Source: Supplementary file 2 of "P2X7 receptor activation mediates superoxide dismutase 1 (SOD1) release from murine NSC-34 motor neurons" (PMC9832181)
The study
The authors use murine NSC-34 motor neuron-like cells (a neuroblastoma × spinal cord hybrid line), transiently transfected with the ALS-linked mutant SOD1 G93A fused to EGFP, to ask whether extracellular ATP acting on the P2X7 receptor affects mutant SOD1 release.

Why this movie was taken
To watch live cells on a confocal microscope at 37 °C, with fluorescent and bright-field images every 30 s for 20 min, without (basal) or with 5 mM ATP. This file is a single grey-scale bright-field panel; EGFP is not shown, so transfected and non-transfected cells cannot be told apart here (transfection was typically 17–27%). The file is not individually captioned; it is most likely the 5 mM ATP condition, and the exact moment of ATP addition is not marked. 40 frames; the printed clock runs from 2:00:36 PM to 2:20:06 PM. Scale bar 25 µm.

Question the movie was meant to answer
Does the shape or surface of the cells change over the 20 min and, if so, when, where and in which cells?

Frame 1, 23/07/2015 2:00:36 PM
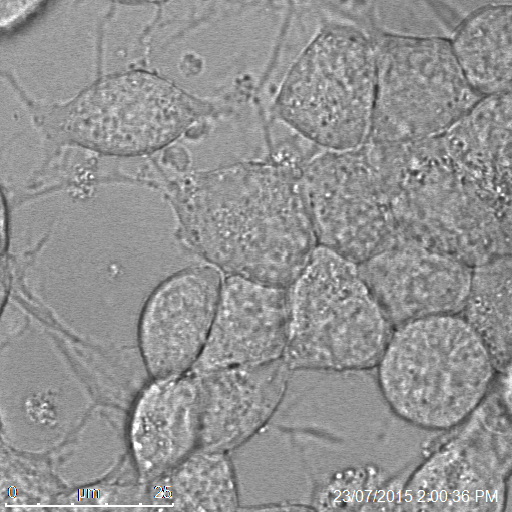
These NSC-34 cells are motor neuron-like hybrids, and they sit at rest in a cohesive cluster. Neighbours press flat against each other into polygons, while a spindle-shaped cell at the cluster's edge tapers into thin processes, and other neurites cross the open substrate. Normally, the actin cortex, anchored to the plasma membrane, resists internal pressure and keeps each surface smooth, while ion pumps hold volume steady.

The experiment probes what extracellular ATP does to that balance. P2X7 is a cation channel that needs high ATP, so a 5 mM dose should engage it, letting Na⁺ and Ca²⁺ in and K⁺ out. In other cells this loosens membrane from cortex, giving blebs and shed vesicles, one possible exit route for mutant SOD1.

Most cells now look intact: bright-field contrast, which comes from refractive index, shows continuous, smooth margins, granular cytoplasm and no large blebs on the cells in the close-up. One cell about 17 µm across is nearly spherical, perhaps preparing to divide or weakly attached; its chromosomes cannot be resolved. Small rounded bodies beside the spindle cell and granular clumps on the substrate are already present, so they cannot be credited to later changes. Whether ATP has been added yet is unknown.

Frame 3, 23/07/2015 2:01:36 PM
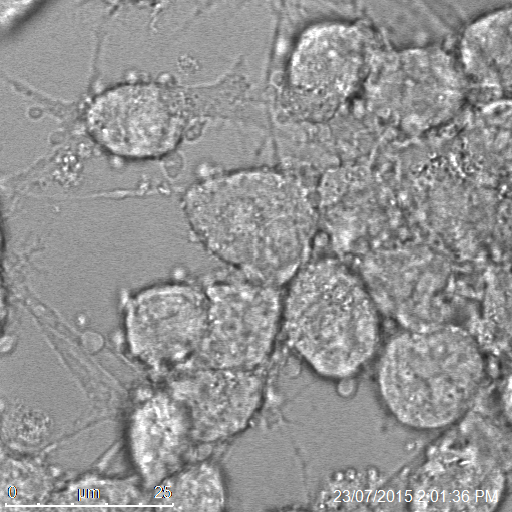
The cells are contracting and losing their spread shape across the cluster, which suggests the stimulus has already reached them. The spindle cell pulls in its tapered ends, shortening from about 22 to 15 µm and leaving thin, granular processes behind. The triangular cell rounds up, and the large central cell draws in its edges. Flat contacts between several neighbours give way to clefts. A focus shift may thicken the dark margins, but cannot explain these new outlines.

Contraction is already clear at 30 s, with only a few small blebs; by 60 s, clear blebs up to about 2.5 µm wide stud many free edges. This order fits myosin tightening the cortex and raising pressure until membrane lifts off, probably through P2X7-driven Ca²⁺ entry and Rho/ROCK, as in other cells. ATP's chelation of Ca²⁺ and Mg²⁺, or acidity, could also loosen adhesions. The cell that was already spherical changes least, having little spread area to retract.

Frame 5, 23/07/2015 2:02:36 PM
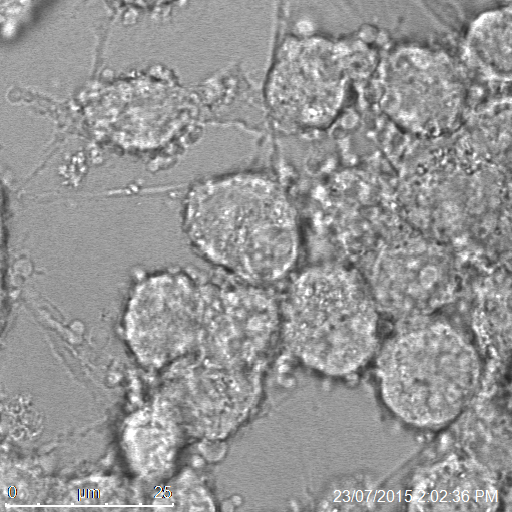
The cells move from contraction into widespread blebbing, as membrane gives way wherever the tightened cortex cannot hold it. The spindle cell has already reversed its shortening: its body lengthens from about 15 to 18 µm and its smooth dark rim breaks up into a crowd of blebs. Blebs also fill the gap between upper cells that opened as they rounded. Retraction continues elsewhere: the large central cell narrows by nearly 3 µm, opening a cleft from its neighbour. The spherical cell keeps its size, with only fine roughening at its edge.

The topmost cell shows how the pressure moves. Within 30 s it becomes two-lobed; by 60 s one lobe has shrunk to a blebbed remnant while the other holds the rounded body. Probably its cortex contracts unevenly, squeezing cytoplasm from one side to the other. Such directed flow suggests working actomyosin and fits poorly with simple passive swelling. Many blebs cannot be matched between frames, suggesting turnover, but shedding cannot be told from retraction here.

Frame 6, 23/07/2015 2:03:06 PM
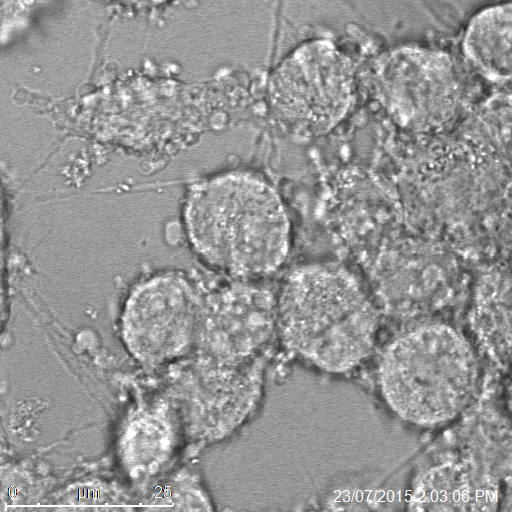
Most cells keep contracting toward spheres, while blebs at many edges turn over within 30 s. The topmost cell resolves its two-lobed shape into one round body about 13 µm wide: its cleft closes, and the blebbed remnant is no longer a distinct lobe. This supports cytoplasm being squeezed back into the main body, probably as cortical tension evens out, although part of the remnant could have moved out of focus.

The large central cell loses about 5% of its outline area and rounds further, widening the gap from its right-hand neighbour. A rounded body nearly 4 µm long now lies against its free edge. The paper's matched fluorescence recording of this field shows that this cell expresses SOD1-EGFP and that the body is filled with it and still joined to the cell, so it is a new bleb, not a released vesicle. A similar-sized bleb below the lower cell has vanished, and the spindle cell's lower edge carries fewer blebs while its body lengthens further, to about 20 µm. Actin and myosin probably rebuild under some blebs and pull them back, but loss alone cannot exclude shedding. Rounded swellings also enlarge along the thin processes, so the response is not limited to cell bodies.

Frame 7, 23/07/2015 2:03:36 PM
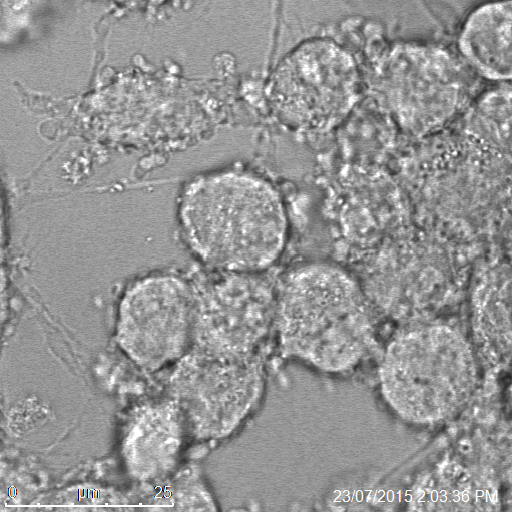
Blebbing now outpaces further contraction: the cells reshape their surfaces while most bodies shrink little. The large central cell changes little in size but shifts about 0.7 µm away from its right-hand neighbour, and the nearly 4 µm bleb on its free edge is gone. The cell may have pulled it back in, or it may have detached or left focus, so its loss is not proof of shedding. A similar-sized swelling beside the left-hand processes also vanishes, so that enlargement was short-lived.

The spindle cell goes on lengthening, from about 20 to nearly 22 µm, and most of its sharp dark rim is lost, so it is probably flattening again while it blebs, ahead of its neighbours. Loss of dense cytoplasm through a leaky membrane could also lower its contrast. It pushes out a pale, clear bleb about 3 µm wide at its left end, where membrane has probably lifted faster than organelles or cortex could follow. Below the upper cells, a rounded lobe roughly 8 µm wide becomes distinct where there had been small blebs; its parent cell is unclear. These opposite changes fit local cortical failure and repair better than uniform swelling. The already spherical cell remains stable.

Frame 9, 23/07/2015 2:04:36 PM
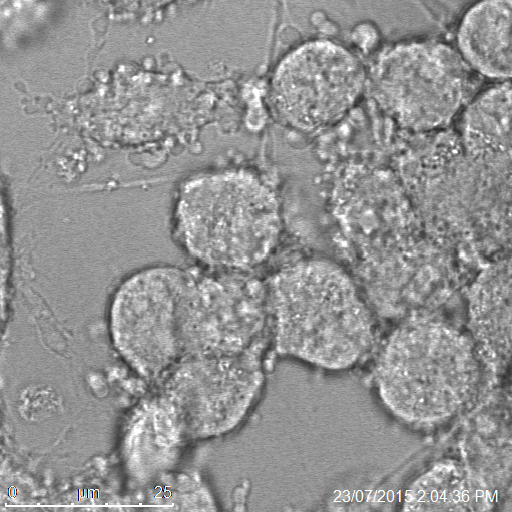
The cells have largely finished rounding, and the movement now lies in their surface protrusions. The roughly 8 µm lobe below the upper cells has collapsed, leaving small blebs and finger-like projections. The spindle cell loses the clear bleb at its left end while one along its lower edge broadens to about 5 µm. Local cortical breaks probably keep opening in new places as old ones are repaired, although the lost blebs could also have detached or left focus. Near the spindle cell's right end, a bright body lengthens along a neurite into a dumbbell; whether it is pinching off is unclear.

The responses are diverging. The lower cluster's left cell grows from about 14 to 16 µm tall, mostly in the first 30 s, and its free edge becomes smooth. Its cortex may be relaxing, ion entry may be drawing in water, or it may be sliding over its neighbour; outline alone cannot measure volume. The large central cell shifts slightly further from the neighbours across the gap, with little size change.

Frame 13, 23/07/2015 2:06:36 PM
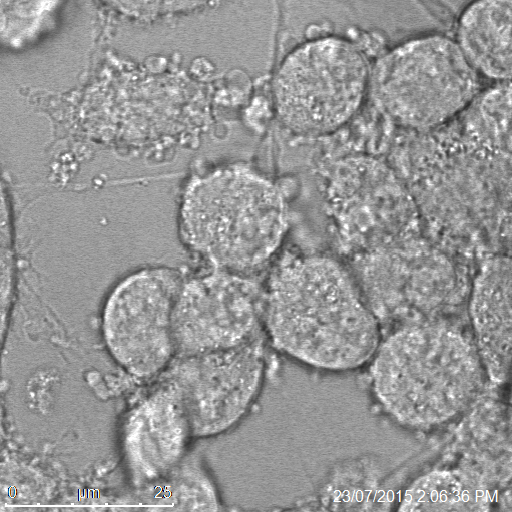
The cells shift from tightening toward partial recovery of their outlines, although blebbing has not stopped. The topmost cell and its right-hand neighbour gradually widen by about 1 µm and gain smoother margins, while most finger-like projections below them disappear. The right-hand cell in the lower cluster loses its concave corner and becomes a smooth oval. Their cortices are probably relaxing and reattaching to membrane, so the left cell's earlier enlargement was not isolated. Water uptake after ion entry could also widen the cells, and a focus change could exaggerate it.

The large central cell stays near 16 µm wide while blebs appear at successive sites around its rim, ending with one about 3 µm wide facing the gap. This fits repeated local cortical failure and repair. Beside the spindle cell, the dumbbell gives way within 30 s to a rounded swelling and a bright clump; a pale sphere about 5 µm wide then becomes distinct. The clump remains on the neurite, so pinching off is not shown.

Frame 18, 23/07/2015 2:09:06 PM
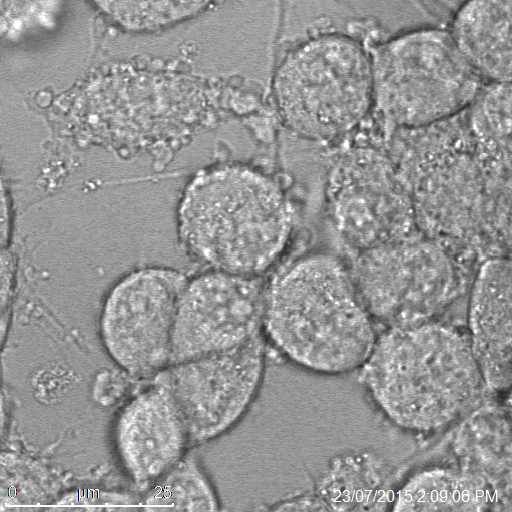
The cells keep recovering their outlines, and some contacts tighten, while blebbing continues as local turnover. The large central cell widens by nearly 1 µm and closes much of the notch above the lower cluster. The topmost cell keeps enlarging, by almost a tenth in outline area, and the upper right-hand cell regains angular corners and presses flatter against it. These changes fit falling cortical tension with membrane reattaching and partial respreading, although ion-driven swelling could add to the widening. A cell entering from the top edge now has a mostly smooth margin and advances about 2 µm toward the spindle cell.

The spindle cell regains tapered ends. Beside it, the pale sphere stays 4–5 µm wide for about a minute and a half, then within 30 s stretches into a lobed body continuous with the cell's tapering right end, so it was probably attached and being drawn back in rather than shed. The lowest cell of the cluster settles gradually into a smooth teardrop, probably flattening into the focal plane.

Around the central cell, the gap-facing bleb disappears and a finger-like protrusion over 2 µm long comes and goes within about a minute. New blebs then appear facing the gap, so cortical failure and repair persist during recovery.

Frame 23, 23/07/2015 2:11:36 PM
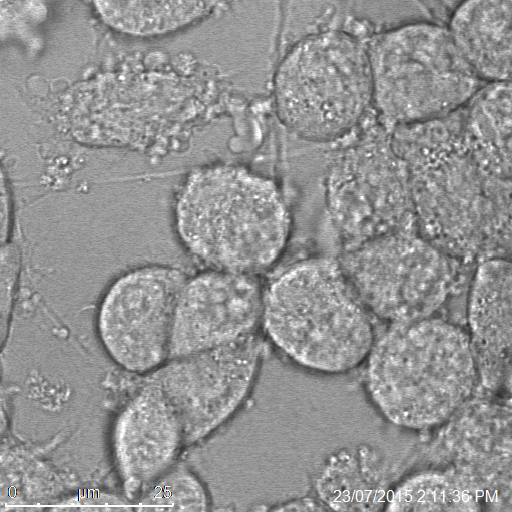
The cells hold the shapes they recovered while blebbing becomes more localised. The large central cell keeps its size, but the blebs and small bodies along its gap-facing edge come and go and leave it almost smooth. Membrane reattachment is probably outpacing cortical failure there, though bleb detachment cannot be excluded. The two upper cells keep their broad contact, and the bubbly protrusions beneath them thin out.

The spindle cell remains unstable. Its right taper narrows to a thin, irregular link, and beyond it the former sphere separates into rounded lobes, then extends over the last minute into a curved protrusion about 7 µm long. My earlier reading that this body was being drawn back in was therefore premature; neither retraction nor shedding is established. The cell's lower margin smooths partly as a bleb over 3 µm wide swells on its upper edge.

In the lower cluster, a rounded body beside the lowest cell collapses to a ragged remnant, while a small bleb forms at that cell's tip.

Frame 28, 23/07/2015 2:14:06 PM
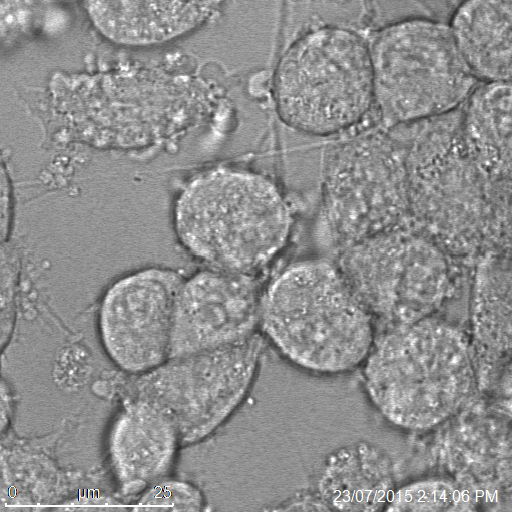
The cells mostly hold their shapes, but the spindle cell loses the irregular bridge between its right end and the topmost cell. For two minutes the bridge keeps deforming; beneath it, rounded lobes give way to a finger-like protrusion about 8 µm long that swings downward. In the last 30 s the bridge disappears, leaving the spindle cell blunt-ended and a pale rounded body about 3.5 µm wide against the topmost cell. Residual tension probably severed this thin process, the clearest candidate so far for membrane separation. However, a thread out of focus could persist, or the body could be a new bleb of the topmost cell.

The lowest cell of the cluster loses its tip bleb within about a minute, and its teardrop tip stays pointed until the last 30 s, when the cell rounds up and a new bleb 3–4 µm wide bulges there; pressure may be escaping through weakened cortex. Nearby, a granular clump rounds up as it drifts about 5 µm, so it is only loosely held. The large central cell stays stable, with small rim blebs, and the two upper cells keep their contact.

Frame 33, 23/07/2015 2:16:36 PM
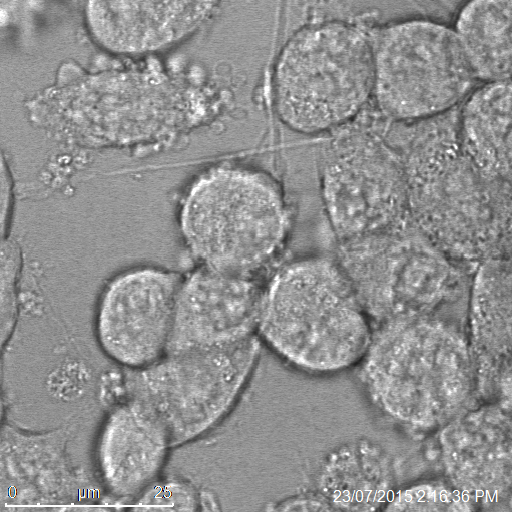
The spindle cell is still bursting and repairing its cortex as a neighbour reaches it, while the other cells largely hold their size. After losing its bridge, the spindle cell gathers its dangling right-hand protrusion into a compact clump within 30 s, and clear blebs 2–3.5 µm wide then appear and vanish around that tip. Further blebs swell at its left end and crowd its upper edge, yet both ends finish tapered. Some clear spheres look separate from the cell, but links out of focus cannot be excluded.

The smooth cell advancing from the top edge closes the last gap and by about 2:15:36 meets those upper-edge blebs. It is probably still respreading, so a recovering cell and a blebbing one now lie in contact.

The pale body against the topmost cell shrinks within 30 s, then flattens along the upright neurite. It therefore resembles attached membrane being reabsorbed more than a freed vesicle, weakening it as evidence of shedding.

The large central cell narrows by 1–1.5 µm in one direction, but its outline area falls only a few per cent, and the two upper cells keep their size as the right-hand one loses its corners. Renewed general contraction is therefore not shown. The lowest cell loses its tip bleb and becomes a smooth oval, suggesting local repair.

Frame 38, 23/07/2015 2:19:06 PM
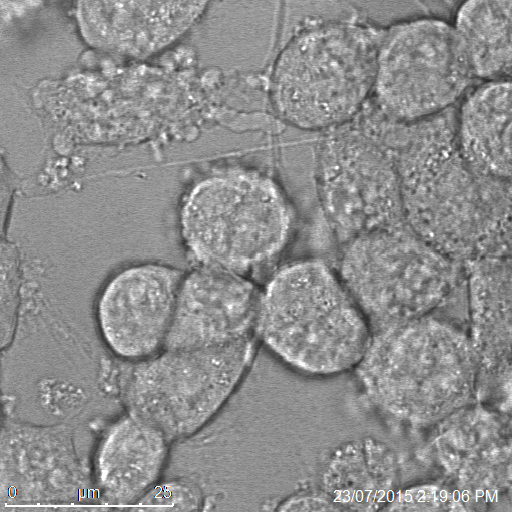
The spindle cell re-forms a link toward the topmost cell, probably by pushing fluid into membrane rather than growing a new neurite. Clear blebs swell beneath its right end during the first minute; over the next minute they give way to a lobed protrusion, then a smooth, pale tube about 10 µm long reaching the upright neurite. Its speed and lack of visible organelles suggest pressure-driven flow, perhaps reinflating a thread that was never cut. The earlier loss of the bridge is therefore weaker evidence of separation. The cell's left end becomes blunt as blebs crowd its edges.

Right of the lower cluster, a spread cell comes to look more oval, with a clearer boundary on its cluster side. Its neighbour there keeps a notch about 1 µm deep, and a small change of focal level could sharpen that boundary, so late contraction is not established.

The large central cell keeps nearly the same outline area while rim blebs come and go, so local cortical failure and repair continue without a lasting change of size.

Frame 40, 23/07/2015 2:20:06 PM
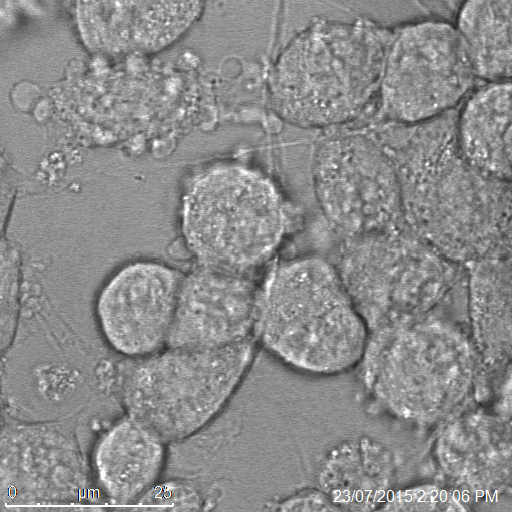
Blebbing is still active as recording ends, so the later recovery was incomplete. The spindle cell's pale tube first smooths into a round-tipped finger about 10 µm long, then within 30 s thins unevenly, leaving a rounded swelling about 2.5 µm wide beyond the upright neurite. Membrane tension is probably beading the tube as its supporting cytoskeleton weakens. Clear blebs, one about 4 µm wide, swell at the cell's left end and lower edge. A pale sphere about 3.5 µm wide also appears between it and the topmost cell without a visible link. This could be a shed vesicle, but one frame cannot exclude an out-of-focus tether.

The large central cell changes little in body size, but its blebs grow more prominent. Its gap-facing bleb gives way to fainter lobes, while another about 3 µm wide emerges at its lower left, consistent with pressure finding new weak cortex. In the matched fluorescence recording these blebs are filled with SOD1-EGFP and still adjoin the cell, so cytoplasm carrying the mutant protein enters them without clear evidence of release.

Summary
These motor neuron-like cells keep their shape by balancing adhesion, actomyosin tension in the cortex and internal pressure. At 2:00:36 they were spread, smooth and joined by flat contacts. By 2:01:06 they were contracting. By 2:01:36 blebs studded many free edges, and by 2:03:06 several bodies had rounded and contacts had opened. The likely chain is ATP opening P2X7, Ca²⁺ entry, Rho/ROCK-driven myosin tension, and then membrane lifting where the cortex failed. None of these molecules was imaged; elsewhere, P2X7 activation blebs receptor-transfected HEK cells but not human microglia [PMC6247771].

From about 2:04:36 rounding largely stopped, while blebs kept appearing and vanishing within 30–60 s. This fits local cortical failure and repair; retraction typically takes 1–2 min in other cells [PMC4632591]. Between 2:06:36 and 2:14:06 many cells smoothed, widened slightly and regained contacts, probably as tension fell, with swelling a possible contributor. The spindle cell differed: it shortened to about 15 µm by 2:01:36, regained nearly 22 µm by 2:03:36, yet never stopped blebbing; it lost a bridge by 2:14:06 and extended a pale tube by 2:19:06. At 2:20:06 blebbing persisted there and around the large central cell, so recovery was incomplete.

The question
Yes: shape and surface both change. Comparing 2:00:36 with 2:03:06 shows rounding and blebbing across much of the field, strongest at free edges, opened contacts and neurites. The 2:06:36 and 2:14:06 frames show partial recovery in the upper and lower clusters, and 2:20:06 shows continued blebbing of the spindle cell. The already spherical cell rounds least, with only modest edge blebs.

This file alone cannot show which cells are transfected, but the other two files are the fluorescence and merged views of this same field. Two cells clearly carry SOD1-EGFP: the large central cell and the right-hand cell of the lower cluster. Both contract and bleb, but so do the spindle and topmost cells, which show no detectable EGFP, so visible mutant SOD1 expression is not needed for the response. Transfected cells' blebs contain SOD1-EGFP. Their bleb load peaks near 2:02:06, falls until about 2:14, then partly returns by 2:20:06. None of the three files is a basal control and the addition time is not marked, so ATP is a likely cause, not a demonstrated one. Vesicle release is not established.

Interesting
1. Neighbours diverge. The cell entering from the top edge has a blebbed margin at 2:03:06 but a mostly smooth one by 2:09:06, and advances about 7 µm until it meets the spindle cell's blebs by about 2:15:36, while the spindle cell keeps blebbing. Neither shows detectable EGFP, so P2X7 level, adhesion or cortical strength may differ. The difference is clear; its cause is unknown. Test with Ca²⁺ imaging, then P2X7 staining of the same cells.

2. Many cells partly recover, although no washout is described. ATP breakdown, receptor adaptation or cortical repair could explain this. I am fairly confident of the recovery, less so of the mechanism. Test with ATPγS or BzATP, repeat dosing, a P2X7 antagonist, ROCK inhibition, and pH- and divalent-matched controls.

3. Some apparently separate bodies later rejoin or flatten onto cells, and a tube about 10 µm long forms within minutes. Membrane may be recycled through hidden tethers, so counting free spheres could overestimate shedding. Confidence is moderate, given the single focal plane. Test with a membrane dye, fast z-stacks, photobleaching across suspected links, and LifeAct plus a tubulin marker.

